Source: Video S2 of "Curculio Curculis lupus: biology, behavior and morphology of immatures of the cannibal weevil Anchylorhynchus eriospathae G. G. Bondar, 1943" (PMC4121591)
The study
The authors collected eggs, larvae and pupae from flowers and developing fruits of the palm Butia eriospatha in São Paulo, Brazil, reared them in the laboratory, described each stage, and tested how larvae of different instars respond when placed together.

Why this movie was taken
It belongs to the behavioural observations on larval encounters. Two first-instar larvae of the same species were removed from the plant and placed in a Petri dish so they could be seen more easily. They are wild, untreated animals; there is no stain or fluorescent marker, and colours are natural. First instars are about 1.5 mm long, with a flattened body, a large forward-pointing head about one fourth of body length, sickle-shaped mandibles and very long setae on the thorax and abdomen. Single view, no panels. The clip may begin after the larvae first met. No clock or scale bar is shown, and the frame interval is not stated; many frames are duplicates.

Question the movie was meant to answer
How do two first-instar larvae of this species behave towards each other when in contact?

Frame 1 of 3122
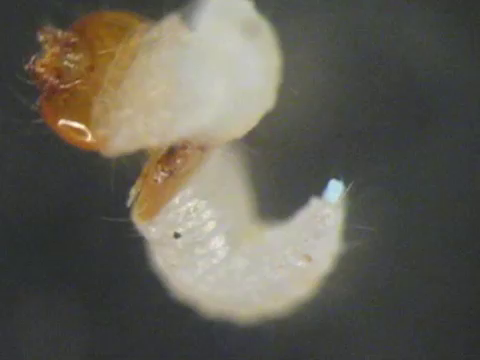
Two palm weevil larvae, each a legless, soft-bodied grub with a hardened head, are already touching. The tanned head capsule anchors the muscles that close the mandibles, while the thin, pale cuticle encloses pressurised blood, gut and fat body. Weevil larvae move without legs by contracting body-wall muscles against this fluid, bending and pushing, and their setae sense touch. That leaves each animal with a strong weapon at the front and a vulnerable body behind it. Sickle-shaped mandibles would suit piercing better than grinding plant tissue, so they may serve in encounters with rivals, though that is a guess here. In other insects that develop inside seeds or fruits, larvae sharing a limited food supply often fight or kill each other. The dish removes the plant and tests whether these two tolerate, avoid or attack one another.

At this moment the lower larva is curled into a C with the front of its head against the soft flank of the other, whose own mouthparts face away into open space. Contact is therefore lopsided: only one larva is placed to bite. Its mandibles are hidden by its neighbour's body, so a grip cannot be confirmed, and no wound or leaking blood is evident. One still frame cannot separate attack from chance contact.

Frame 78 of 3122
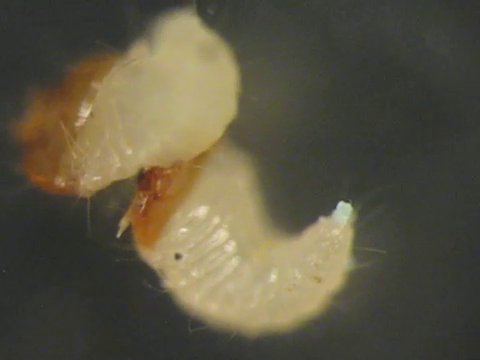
The lower larva is probably holding its neighbour with its mandibles, rather than merely resting against it. The upper larva straightens partway and appears to roll, then curls up again with its head swung toward its captor's side, yet the lower larva's head stays against the same stretch of flank throughout. Midway, a dark, curved mandible comes into view across that flank and ends in what looks like a forked tip. Both points then lie in view against the skin, so at that moment this mandible rests on the surface rather than buried; afterwards its tip points into the flank and is hidden again. Its partner is not seen, so a pinch of skin between the two is likely but unproven, and no fluid leaks out.

The upper larva's bending is probably waves of body-wall muscle contraction working against its pressurised blood, perhaps an attempt to twist free, though ordinary legless wriggling would look similar. The lower larva barely changes its C-shape, which suits an animal braced behind a sustained bite. The upper larva's mouthparts still do not reach its opponent, so the contact remains one-sided. The yellower bodies follow a whole-image colour shift, not a change in the larvae.

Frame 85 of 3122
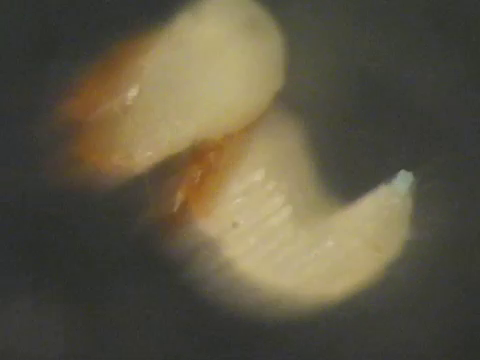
The two larvae stay locked in the same one-sided contact, with no new behaviour over this very short interval. The lower larva keeps its C-shape and its head capsule stays against the same part of its neighbour's flank. The upper larva remains curled, with its head still out of reach of its opponent's body. Both animals shift together in the same direction while going out of focus, the lower one's tail about 1.4 times as far as the upper one's trunk. The shared part fits the dish or camera being moved better than crawling, since these legless grubs would have to bend or ripple their bodies to travel that far; the difference could be a slight bend or tilt of the pair.

Because the shift probably carried both passively, it adds little evidence for a grip; the pair would also move together if they were merely touching. The blur hides the mandible seen earlier, so a sustained bite remains likely but unproven, and piercing or fluid loss cannot be judged here.

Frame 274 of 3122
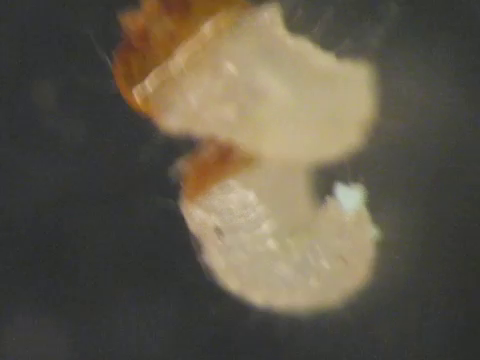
The upper larva is now working its body hard, while the lower one stays attached, which strengthens the case for a sustained mandible grip. The upper larva uncurls and swings its rear out, rolls partly about its long axis, pauses almost unchanged, then appears to tilt its hind end out of the focal plane, so its trunk looks shorter. Through these changes of pose the lower larva's head stays at its neighbour's front-to-middle trunk. Dark mouthpart tips, probably mandibles, show against the skin there midway. Unlike the earlier shared drift, this is movement of one body relative to the other, and mere touching would probably have broken.

Body-wall muscles pushing on pressurised blood probably drive the twisting, which may be an escape attempt. The lower larva keeps its C-shape, perhaps bracing its bite. The upper larva's own mouthparts come into view but point away, so it does not retaliate. No leaking blood or clear wound is visible, leaving piercing unproven.

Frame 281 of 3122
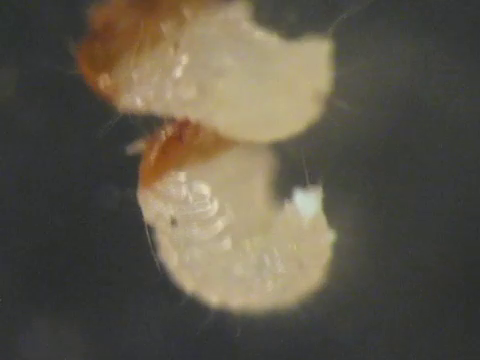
The lower larva keeps its head against its neighbour's flank, and its front end moves slightly with that flank. Both bodies shift sideways together by almost the same amount, which again fits a moved dish or camera rather than crawling. Beyond this shared drift, the upper larva and the lower one's head move a little further from the lower larva's nearly level tail, so its C opens slightly. That fits a head pulled along by a body it is gripping, although a small tilt could look the same, and the mandible tips remain hidden.

Better focus now shows transverse folds in the lower larva's skin behind its head. Such folds in soft cuticle probably let the body bend and stretch as muscles press on the blood inside; they cannot be read as a new contraction, since blur could have hidden them before. The upper larva makes no clear new struggle or counterattack, and no wound or leaking blood is visible.

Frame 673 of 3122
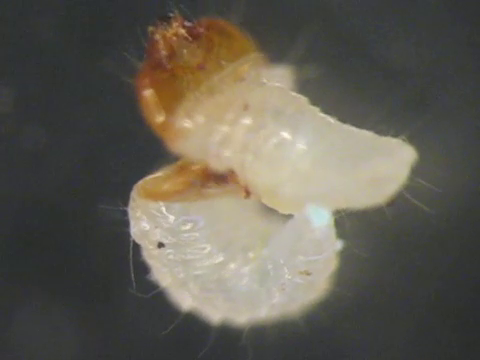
The lower larva holds on through repeated struggle, making a sustained mandible grip much more likely than chance contact. Three times the upper larva swings from lying nearly straight to a pose with its trunk almost end-on and its rear out of focus, pauses, and swings back. Each time the lower larva's head turns outward with it and its C opens, then curls tightly again as the upper larva returns. The two heads move almost in step: the lower larva's head travels about two-thirds as far as its neighbour's, while its tail moves only about a quarter as far. Its head stays at the same front-to-middle trunk, and dark mouthpart tips show against the skin there before and after.

The lower larva is therefore not a rigid brace, as I suggested earlier; its soft, fluid-filled body bends while the head stays attached. Body-wall muscles probably power the upper larva's swings, and their repetition suggests bursts of effort, perhaps to break free, but its mouthparts still face away and it does not bite back. Without a visible wound or leaking blood, piercing remains unproven.

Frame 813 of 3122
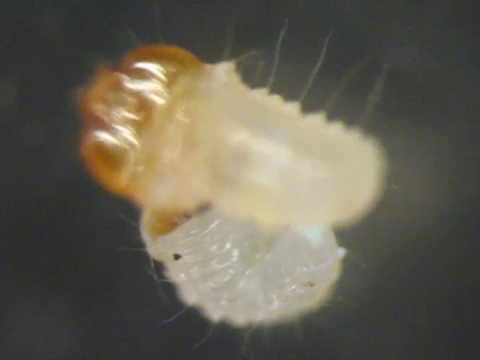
The upper larva stays fairly quiet through most of this interval, then rolls its whole body about its long axis, and the lower larva still does not let go. Early on, the lower larva's mouthparts go from spread, with a dark tip set apart at its neighbour's skin, to a narrow point pressed against it. That could be jaws closing again on the flank, or the head turning. The pair then mainly drifts together, until the roll comes quickly. The upper larva's head turns so its mouthparts swing farther to the side, and its trunk looks broader, as expected when a flattened body turns from its edge toward a broad face. A row of segmental bulges bearing long setae comes into profile.

Unequal contraction of body-wall muscles on the two sides probably drives the roll, perhaps as another attempt to wrench free. It instead brings the trunk over the lower larva's head, largely hiding the mandible tips, and leaves the hind trunk against the tail tip of its captor, where a pale object sits. The lower larva's front end is dragged only slightly and its tail hardly moves. The upper larva still does not bite back, and no wound or leaking blood is visible.

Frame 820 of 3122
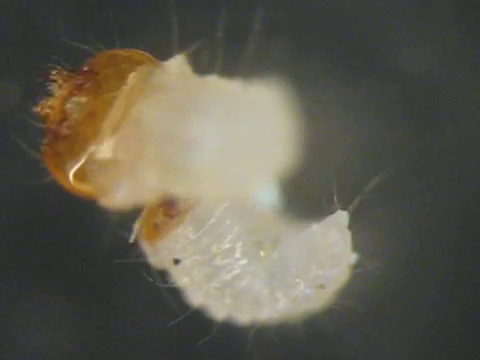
The upper larva makes another fast heave, and the lower larva still does not let go. The upper larva's head swings forward and away from its neighbour, while its trunk shortens sharply and its rear blurs, so its hind body has probably tilted out of the focal plane again. Body-wall contraction may also have shortened it, but the blur favours tilting. The pose is then held, so this looks like a burst of muscle activity followed by a pause, perhaps another escape attempt.

The heave also strips the pale object from the lower larva's tail tip. That tip emerges with its setae but without the object, and a similar pale spot now rides on the upper larva's hind trunk, which had been resting there. Transfer by contact points to something loosely stuck on, such as a particle or secretion, rather than a body part. The lower larva's head is uncovered, with dark mouthparts pressed against about the same front part of its neighbour's trunk. Its body otherwise hardly moves, so the grip apparently survives without a counter-pull. The upper larva's mouthparts, now sharply in view, still face away. No wound or clear leak of blood is visible.

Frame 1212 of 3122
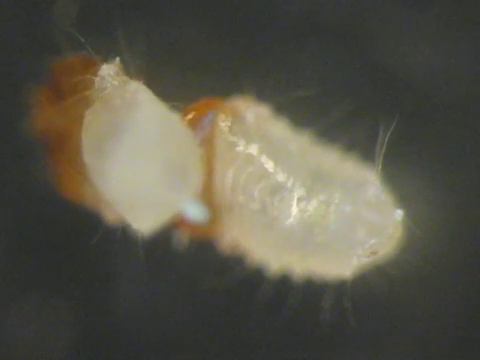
The lower larva rolls and keeps its hold, so its grip survives a reorientation of its own body as well as its neighbour's struggles. First its C opens; then both segmented sides of its flattened trunk come into view, and a dark speck on its flank turns out of sight. It now looks straight, but part of that may be a curved body seen face-on. Its neighbour's twisting may have turned it, or its own body-wall muscles may have realigned it behind the bite.

The upper larva swings repeatedly from nearly end-on to lying over its opponent's head and back. The trunk hides the lower larva's dark mouthparts each time it lies across them, and they reappear against the same front flank when it swings off, which supports one lasting hold. At the end they are covered again, though the head stays pressed there. The upper larva still makes no visible counterattack. The pale object it picked up from its captor's tail stays on its hind trunk through these swings and now protrudes from it. It sits away from the bite and came from the other larva, so it is not wound blood; piercing remains unproven.

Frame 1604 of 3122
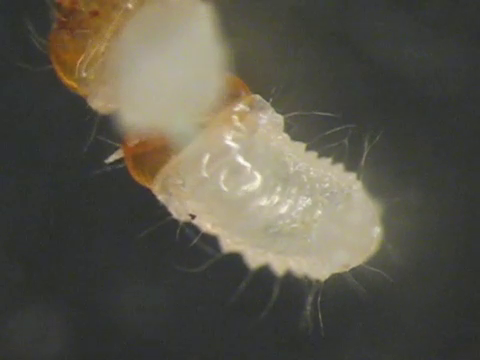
The lower larva still holds on as its neighbour makes another large heave, so the grip outlasts repeated struggle. The upper larva first swings its trunk aside and back, then throws its hind body across its opponent's back, so close to the lens that it blurs. As it settles there, a narrow edge of the lower larva's head comes sharply into focus, with dark, pointed mouthparts lying against its neighbour's flank behind the head. The upper larva draws back more gradually and ends nearly end-on again. Body-wall muscles working against pressurised blood probably power this, perhaps as an escape attempt; its dark mouthparts point away, so it still does not bite back.

The lower larva's head turns with its neighbour's front trunk while its tail stays nearly in place. The close folds behind its head become less evident and its trunk looks slightly longer, which fits soft cuticle being stretched by the pull, although tilt could do the same. The dark flank speck is visible again, so it has probably rolled partly back.

The pale object rides on the upper larva's swinging hind end, with dark specks beside it, so it is not blood from the bite. Piercing remains unproven, since the trunk hides the mandible tips at the end and no leak shows.

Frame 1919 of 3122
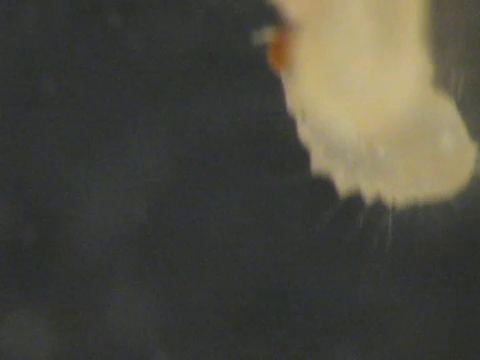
The lower larva still appears to hold on while its neighbour twice lays its trunk across its back. After the first sprawl the upper larva lifts its hind end into focus, and the pale object there is sharp and angular, beside a dark speck. It came off its captor's tail and lies well away from the bite, so an adhering particle is likelier than blood or glare. The upper larva then swings aside, and as its front end moves out and back past its opponent, the lower larva's head capsule pivots after it while the hind body stays nearly put. Transverse folds sharpen behind the head, as expected if soft cuticle lets the anchored head be towed. The dark mouthparts, uncovered midway, still face the neighbour's underlying trunk, but their tips are not resolved.

The final heave is large, and the blurred trunk covers most of the lower larva's head. The lower larva also shifts as a whole with little change in head-to-tail spacing, so drag and dish movement cannot be separated. Body-wall muscles probably power both throws, perhaps as escape attempts. Neither retaliation nor piercing is visible.

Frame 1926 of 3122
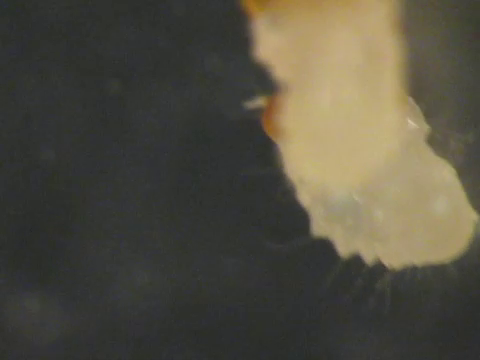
The pair stays locked together, with little new behaviour over this short interval. Both larvae travel the same way by nearly the same distance, and the lower larva keeps its shape and the edge of its head stays in step with its tail. That uniform shift again fits a moved dish or camera, so it says little about the grip.

The one clear relative change is in the upper larva, whose trunk slides or rolls slightly sideways across its opponent's back. This exposes a flank bulge of the lower larva that had been covered. It is probably a small contraction on one side of the body wall, following the larger heave, though tilt could contribute. The lower larva does not visibly respond.

A tanned edge at the far end of the upper trunk is probably its head capsule, but too little shows to judge where its mouthparts point. The mandible tips at the bite stay hidden, so a continued grip is inferred, and no wound or leaking blood is visible.

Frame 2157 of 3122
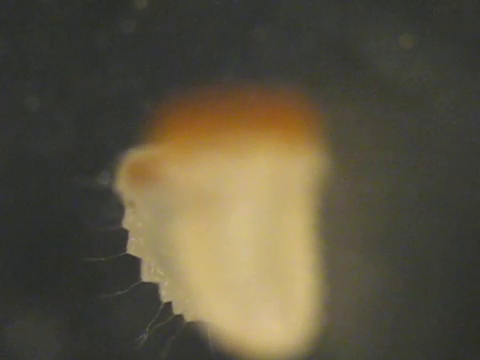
The upper larva draws its trunk back, then heaves it across its opponent again, and the pair stays together through both phases. The withdrawal first uncovers the lower larva's broad head capsule, still facing the neighbour's trunk, with the transverse folds behind it. The upper larva's own head capsule then appears beyond its raised hind end, confirming the tanned edge I tentatively identified before. It shifts its hind end in smaller movements before the fast throw, then largely holds the new pose while both bodies drift together.

Body-wall muscles pressing on the blood inside probably power the heave, perhaps as another escape attempt. The lower larva straightens somewhat and turns its front end, probably towed by the bite, though rolling or dish movement could contribute. Its mandibles are hidden throughout, so a continued grip is inferred. The upper larva's head is now too blurred to show where its mouthparts point, so retaliation cannot be judged; no wound or leaking blood is visible.

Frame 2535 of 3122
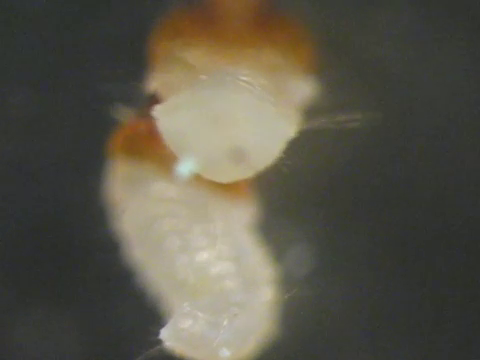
The lower larva keeps its hold as the upper one goes from lying across its back to throwing its hind end up and away, another large struggle. At first the upper larva covers its opponent; its sharp head and folded back are exposed, and its trunk then bends. On the side where the lower larva's mouthparts meet it, the skin behind the upper larva's head stands out as a lobe that has no match on the other side, as expected of soft cuticle being pulled by a bite, though its roll may exaggerate this. The upper larva's hind body then swings up toward the lens, uncovering the lower larva's head and trunk. A dark point, probably a mandible, shows at the same front flank at the end, so the grip is better supported than when it was hidden.

The lower larva stays nearly straight for a while, then its hind body bends sideways, either by its own muscles or dragged by the pull. The upper larva's head points away, so it does not retaliate. The pale object remains on its hind end, far from the bite. No leaking blood shows at the lobe, and piercing is still not visible.

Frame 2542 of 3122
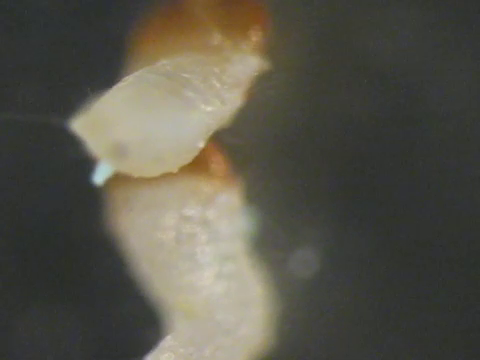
The upper larva swings its raised hind end sideways and rolls its trunk, and the lower larva's front end turns with it. The hind tip sweeps steadily across its captor's head, while folds deepen along the trunk and its own head capsule turns to a narrower view. Body-wall muscles contracting more on one side probably bend and twist the trunk, perhaps as another attempt to work loose.

The lower larva's head capsule pivots, and a pale speck comes into view on its flank, suggesting that its body rolls too. Its tail also moves back from its head, so it has probably extended or straightened slightly. This fits a soft body twisted through a bite, but the hind end now covers the mandible seen just before, so the grip is again inferred.

The upper larva's pale object now stands out in profile as a short rod. Like the similar speck on its captor, it is probably an adhering particle, since it changed owner earlier in the encounter and keeps its angular form. No retaliation or wound is visible.

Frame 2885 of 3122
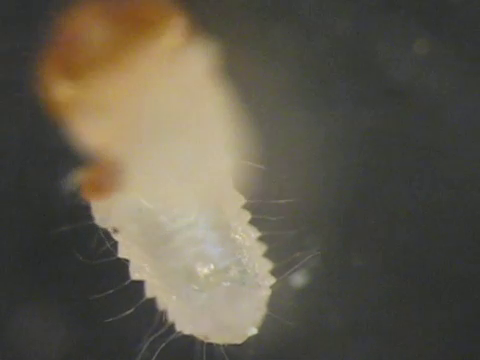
The lower larva stays with its neighbour through another cycle of swinging and heaving, now with its own trunk uncurled and flat. First it loses its sideways bend and rolls: the pale flank speck goes out of sight, the dark speck returns, and both rows of setae-bearing side bulges show. Relaxing body-wall muscles or its neighbour's twisting could have done this.

As the upper larva's hind body swings aside, the lower larva's head capsule pivots after it while the tail hardly moves, as expected of a head tethered by a bite. Dark reddish structures at the front of that head, probably mouthparts, face the neighbour, but the contact itself is covered. The upper larva then extends its trunk over its opponent's head and front back, leaving only a corner of the head capsule exposed, probably another escape attempt.

Its own mouthparts are too blurred to rule out retaliation. The grip is inferred, and no wound or leaking blood is visible.

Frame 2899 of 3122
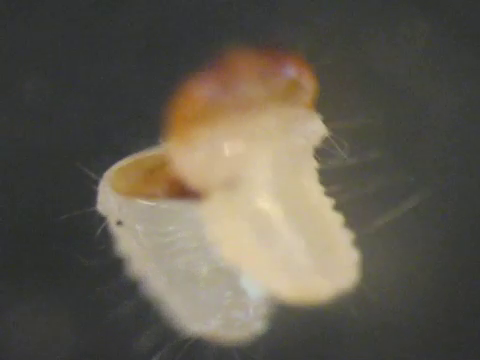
The lower larva is still attached, and its mouthparts are uncovered again at its neighbour's flank just behind the head, so the grip inferred while they were hidden is now better supported. The upper larva quickly swings its raised hind body down and sideways off its opponent's head and front back, then settles almost alongside it and holds that pose. Body-wall contraction, perhaps stronger on one side, probably drives the swing, and lowering the trunk brings its side bulges and long setae into view.

The lower larva's head capsule now lies sharply across its own body axis while its tail stays nearly in place. Its soft, folded front end probably lets the head follow the bitten flank. A faint dark smudge in the neighbour's skin beside the mouthparts could be a mandible tip seen through cuticle, but a shadowed fold would look similar, so piercing remains unproven. The upper larva's head points away from its opponent, which argues against retaliation, and no leaking blood is visible.

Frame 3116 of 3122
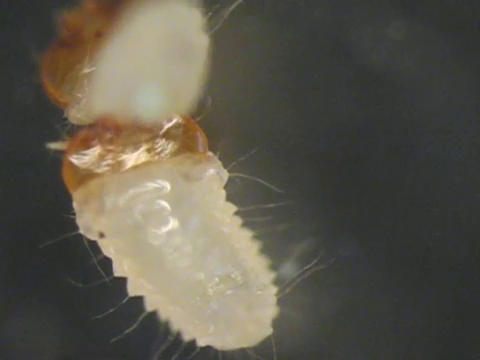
The lower larva stays with its neighbour through one last large heave, so the clip ends with the pair still together. While the upper larva holds its pose with only small adjustments, the lower larva's jaws come into clear view and move. A dark mandible tip swings out past the edge of its neighbour's flank and stands free of the skin, while other mouthparts stay in contact, then it comes back toward the flank. The biter therefore opens and probably resets its bite rather than staying locked, and this tip is not buried at that moment. Dark mouthparts then lie against a lobe of skin behind the upper larva's head until the pose breaks.

The upper larva, its own head pointing away, then quickly throws its hind end up toward the lens and across its captor's head, and mostly holds it there. Body-wall muscles pressing on blood probably power this, perhaps as another failed escape attempt; it is clearly still alive. The lower larva's head, previously turned sharply across its body, swings back nearly into line, and its trunk rolls to show both rows of setae-bearing bulges. The hind end now covers the mandibles, so the final grip is inferred.

Overall, this encounter looks like sustained, one-sided aggression, with no clear retaliation. Piercing, wounding and death are not shown.

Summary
The larvae are legless; body-wall muscles working against pressurised blood probably power their bending and rolling. The lower larva's jaws and hard head act as a clamp, and its soft front body as a flexible tether. At frame 1 its head already lies against its neighbour's flank, and by frame 49 a mandible, apparently fork-tipped, lies exposed across the skin there. From about frame 31 the upper larva struggles in bursts, twisting, rolling and throwing its hind body over its captor (three swings between frames 281 and 673, then 813–820, 1399, 1681, 1919, 2107, 2887, 3031), with pauses between. During the three swings the lower larva's head follows its neighbour's almost in step, while its tail moves far less. Its body passes from a tight C (frames 193, 673) to a flat, rolled-out pose (frames 1604, 3116). At about frame 814 a pale object on its tail tip passes to the upper larva's hind trunk. At frames 2911–2917 one of its mandibles swings open, clear of the skin, and then returns. The pair is still joined at the end, and the upper larva is still heaving. Several shared drifts (such as frames 85 and 1926) were probably dish or camera movement. Only frame numbers are known, so durations cannot be given.

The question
The movie answers this partly. In this pair one larva was aggressive, almost certainly seizing the other with its mandibles again and again or without a break, while the other struggled and did not clearly retaliate. The best evidence is the exposed mouthparts at the flank (frames 49, 163, 697, 883, 1423, 2521, 2911), the lobe of skin drawn toward them (frame 2263) and the biter's head turning with its neighbour (frames 281–673). The grip is inferred where the trunk covers it, including at frame 3116. The movie does not show who started the contact, whether the cuticle was pierced, whether the victim was eaten or later died, or how typical this is: it is one pair in an open dish. In the authors' Video S3, by contrast, a second-instar larva leaves and returns to a first instar that lies still; here the victim is never still for long.

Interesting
1. The biter keeps to about the same site, roughly a quarter to a third of the way down its victim's trunk, but its jaws are not simply locked. A mandible lies on the skin at frames 49–55, the mouthparts change from spread to closed between frames 679 and 697, and a mandible opens at frames 2911–2917. It may be working one spot repeatedly, out of reach of its victim's jaws. Moderately sure of the site and the late opening, less of re-biting. Test: film many encounters at higher magnification from first contact, scoring jaw openings, bite site, wounds and survival.

2. The biter has a single dark speck low on its flank behind the head (frames 1, 281, 1604, 3116). Other described weevil larvae carry spiracles in a series along the thorax and abdomen (PMC6331514), so one isolated dark spot fits that poorly. Its victim also has dark specks on its hind end, far from the bite (frames 1321, 2335). Dirt or old healed wounds are both possible. Low confidence. Test: clean the larvae, then compare both sides under high magnification and follow artificially punctured larvae.

3. The pale object moves from the lower larva's tail to the upper larva's hind trunk between frames 811 and 817, and stays there to the end. That rules out a fixed body part and makes reflection very unlikely. Its sharp, angular shape (frames 1, 1699, 2335, 3037) favours a sticky particle, perhaps plant debris or dried anal secretion; similar specks occur on the biter's flank (frame 2545). Fairly sure of the transfer, unsure of the material. Test: collect and examine the object.

